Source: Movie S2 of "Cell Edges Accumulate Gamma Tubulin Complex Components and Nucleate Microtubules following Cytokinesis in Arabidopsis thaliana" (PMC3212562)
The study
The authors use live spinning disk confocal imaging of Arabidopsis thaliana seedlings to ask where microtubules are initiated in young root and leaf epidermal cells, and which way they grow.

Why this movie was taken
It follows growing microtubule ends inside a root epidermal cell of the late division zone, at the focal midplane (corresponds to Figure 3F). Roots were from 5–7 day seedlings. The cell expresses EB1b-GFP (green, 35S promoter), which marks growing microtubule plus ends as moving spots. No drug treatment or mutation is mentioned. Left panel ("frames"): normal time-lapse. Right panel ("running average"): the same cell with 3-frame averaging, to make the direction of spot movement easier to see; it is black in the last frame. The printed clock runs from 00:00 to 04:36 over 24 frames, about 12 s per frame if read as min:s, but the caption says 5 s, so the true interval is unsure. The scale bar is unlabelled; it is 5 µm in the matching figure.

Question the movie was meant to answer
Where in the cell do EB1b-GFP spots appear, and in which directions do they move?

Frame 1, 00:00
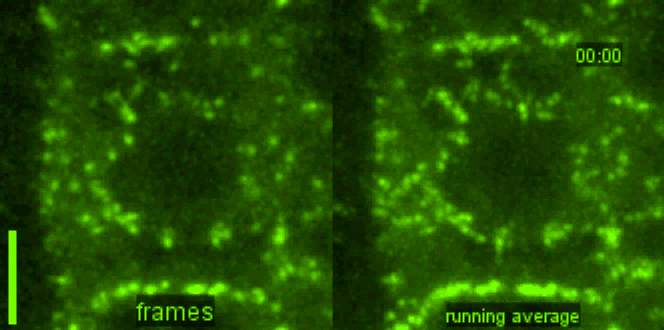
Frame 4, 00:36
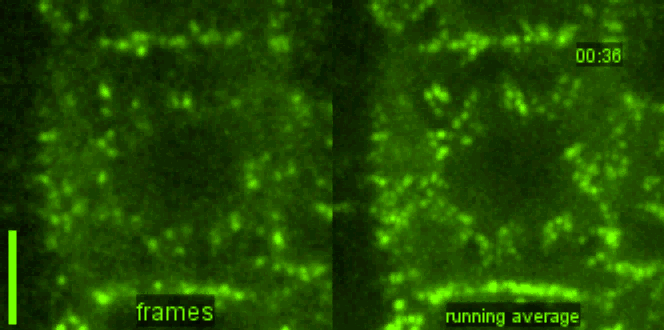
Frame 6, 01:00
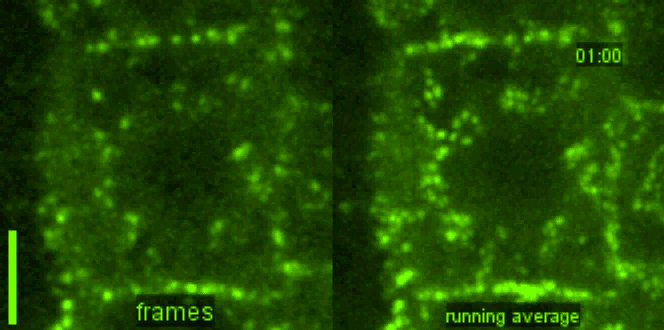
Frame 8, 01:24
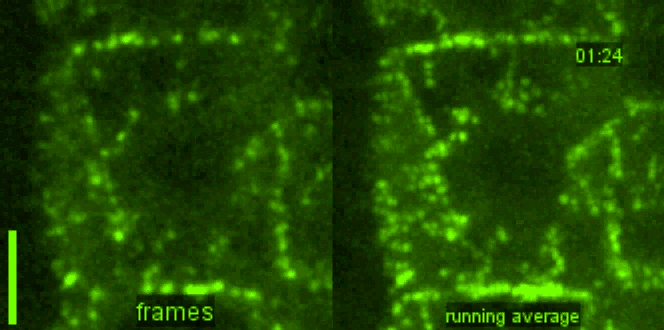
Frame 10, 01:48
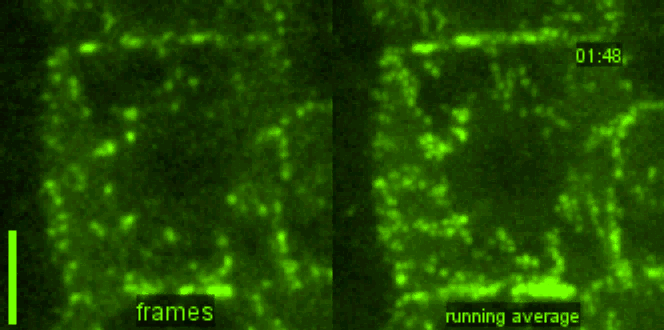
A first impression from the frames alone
One nearly fixed perinuclear site appears to send growing ends along different arms at different times. In the averaged close-ups, EB1b-GFP occupies nearly the same position at the lower nuclear margin in most frames, wandering by roughly half a micrometre. The occupied route below it changes. Around frames 5-7 a file runs obliquely toward the lower left. In frames 11-18 it runs mainly toward the lower right, and in frames 19-21 both arms form an inverted V. A single fixed bundle would keep one direction. A stable origin with changing output suggests an initiation site that fires microtubules at varying angles, or a bound mother microtubule from which daughters branch. Nuclear-surface and branched initiation by γ-tubulin complexes are both known in plants; their action here is inference. Averaging exaggerates persistence.

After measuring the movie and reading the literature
A nuclear-edge hotspot, not a proven launch site
In one plant root cell, a spot on the lower edge of the nucleus carries growing microtubule ends in 17 of 24 frames, but other spots on the nucleus do as well or better, and one of its two routes appears to carry ends in both directions, so a single launching point is not shown.

In this root cell, microtubules run between the nucleus and the cell edge. The first reader saw one spot on the lower nuclear margin that seemed to launch growing ends along different arms. The test that claim needs most, ends starting at the spot, came out no better than chance: 1 outward start, where shuffled frames give 0.92 on average. Tests with a nucleator marker, a tubulin channel or a second cell cannot be run here.

The lasting spot itself is real. The 'running average' is a four-frame running maximum, so I used single frames. A spot lies within 0.38 um of one point in 17 of 24 frames; local jitter never reached that in 100 trials, although the effect weakens at a wider radius, p = 0.02. It is not unique: other margin positions are as persistent or more so, and jittered profiles peak at 0.72 on average somewhere on the margin, against 0.83 at the site.

The arms exist, but not as described. Of 11 four-frame tracks below the nucleus, 2 run outward on the lower-right arm from near the site, in frames 2-5 and 21-24, so there is no clean switch. One runs outward at lower left, first seen 1.4 um away.

In frames 12-16, when the lower-right arm was said to be the output, its strongest signal probably moves toward the nucleus. This is 1 path. The line search supports it (p = 0.04 or less), but the arm was chosen after viewing, a clipped search was weaker at short lengths, lag correlation showed no direction, and four-frame linking called none of 11 tracks inward. The spots are followed to about 0.8 um from the site.

Outward growth prevails in the upper gap, 32 triplets against 2, and less so below, 15 against 6; triplets overlap.

I read this as one of several often-occupied zones on this nucleus, with ends leaving near it and probably one arriving (55%). What holds the position is untested. Gamma-tubulin there is inference, though Fig. 1 and Fig. S2 show perinuclear GCP2 puncta. Depth is a limit, since Fig. 3F is described as 5 um projections.

The nearest opened paper is the source, which reports emergence at the nuclear surface. Left as new are the occupancy of one position and the probable inward end. Dotted GIP1 at nuclear minus ends and radial nucleus-to-cortex microtubules are known. The likeliest prior report, from 2014, could not be opened. A modest new case of a known kind.

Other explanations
1. A single initiation site with changing output angle, about 15%. For: persistence; 2 lower-right outward tracks near it. Against: only 1 strict start, equal to chance; lower-left track first seen 1.4 um away; other margin positions as persistent; probable inward path in f12-16. No nucleator marker.
2. A crossing or bundle of opposite polarity near the nucleus, with ends passing through, about 15%. For: the inward path and 3 passes (2 inward, 1 outward), a possible leftward series f12-17. Against: passes are not clearly above the null (1.0 +- 1.0, max 5), and the inward series is followed only to 0.8 um from the site. Ends entering from another depth would look like starts. Fig. 3F is described as 5 um projections, the movie caption as focal midplane.
3. Branching from a bound mother microtubule, about 5%. Untestable without tubulin.
4. Display or density artefact, about 5%. The 4-frame maximum makes arms look simultaneous and lasting. Persistence survives at 7 px (0/100) and weakens at 10 px (p = 0.02).
The remaining 5% is left for causes not considered.

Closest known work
Nearest opened: PMC3212562 (source). Same cell, nuclear-surface emergence and outward growth. Left as new: one position's 17/24-frame occupancy and 1 probable inward path; neither is discussed in the passages read.
PMC3842039 (opened in passages): AtGIP1-GFP is dotted on the nuclear envelope and at minus ends of some perinuclear microtubules. Same: discrete perinuclear sites. Differs: no timing of emission in those passages.
PMC5997327 (opened in passages): endoplasmic microtubules assemble on the nuclear surface and radiate to long-lived cortical tethers. Same: lasting nucleus-to-cortex links. Differs: the stable sites are at the cortex.
PMC4203123 (search result only): branching, parallel and de novo nucleation at the cell surface, not the nucleus.
PMC4160572 (Ambrose and Wasteneys 2014, nuclear-surface initiation): known from the reference list of PMC5997327, not in the open collection. It may already contain this result, so novelty is unsettled.

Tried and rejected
Lag cross-correlation gave no direction on the lower-right arm (f1-24 z = 0.4; f10-17 z = -0.6) although it worked on two upper control routes (z = 3.5, 4.7); it therefore does not support the inward path. An earlier version returned nothing. The first line search was clipped and saturated (inward p = 0.35, 0.10 and 0/40 for 4, 5, 6 frames), so it was rerun unclipped. Mask-based in/out scores in a check were unreliable near the lower cusp (the f2-5 outward track scored -2), so distance from the nuclear centre was used in a check. Four-frame linking found 5 outward, 0 inward, 6 neither by the mask score. Not run: a search with the arm chosen blind, and any measurement in Movie S1.

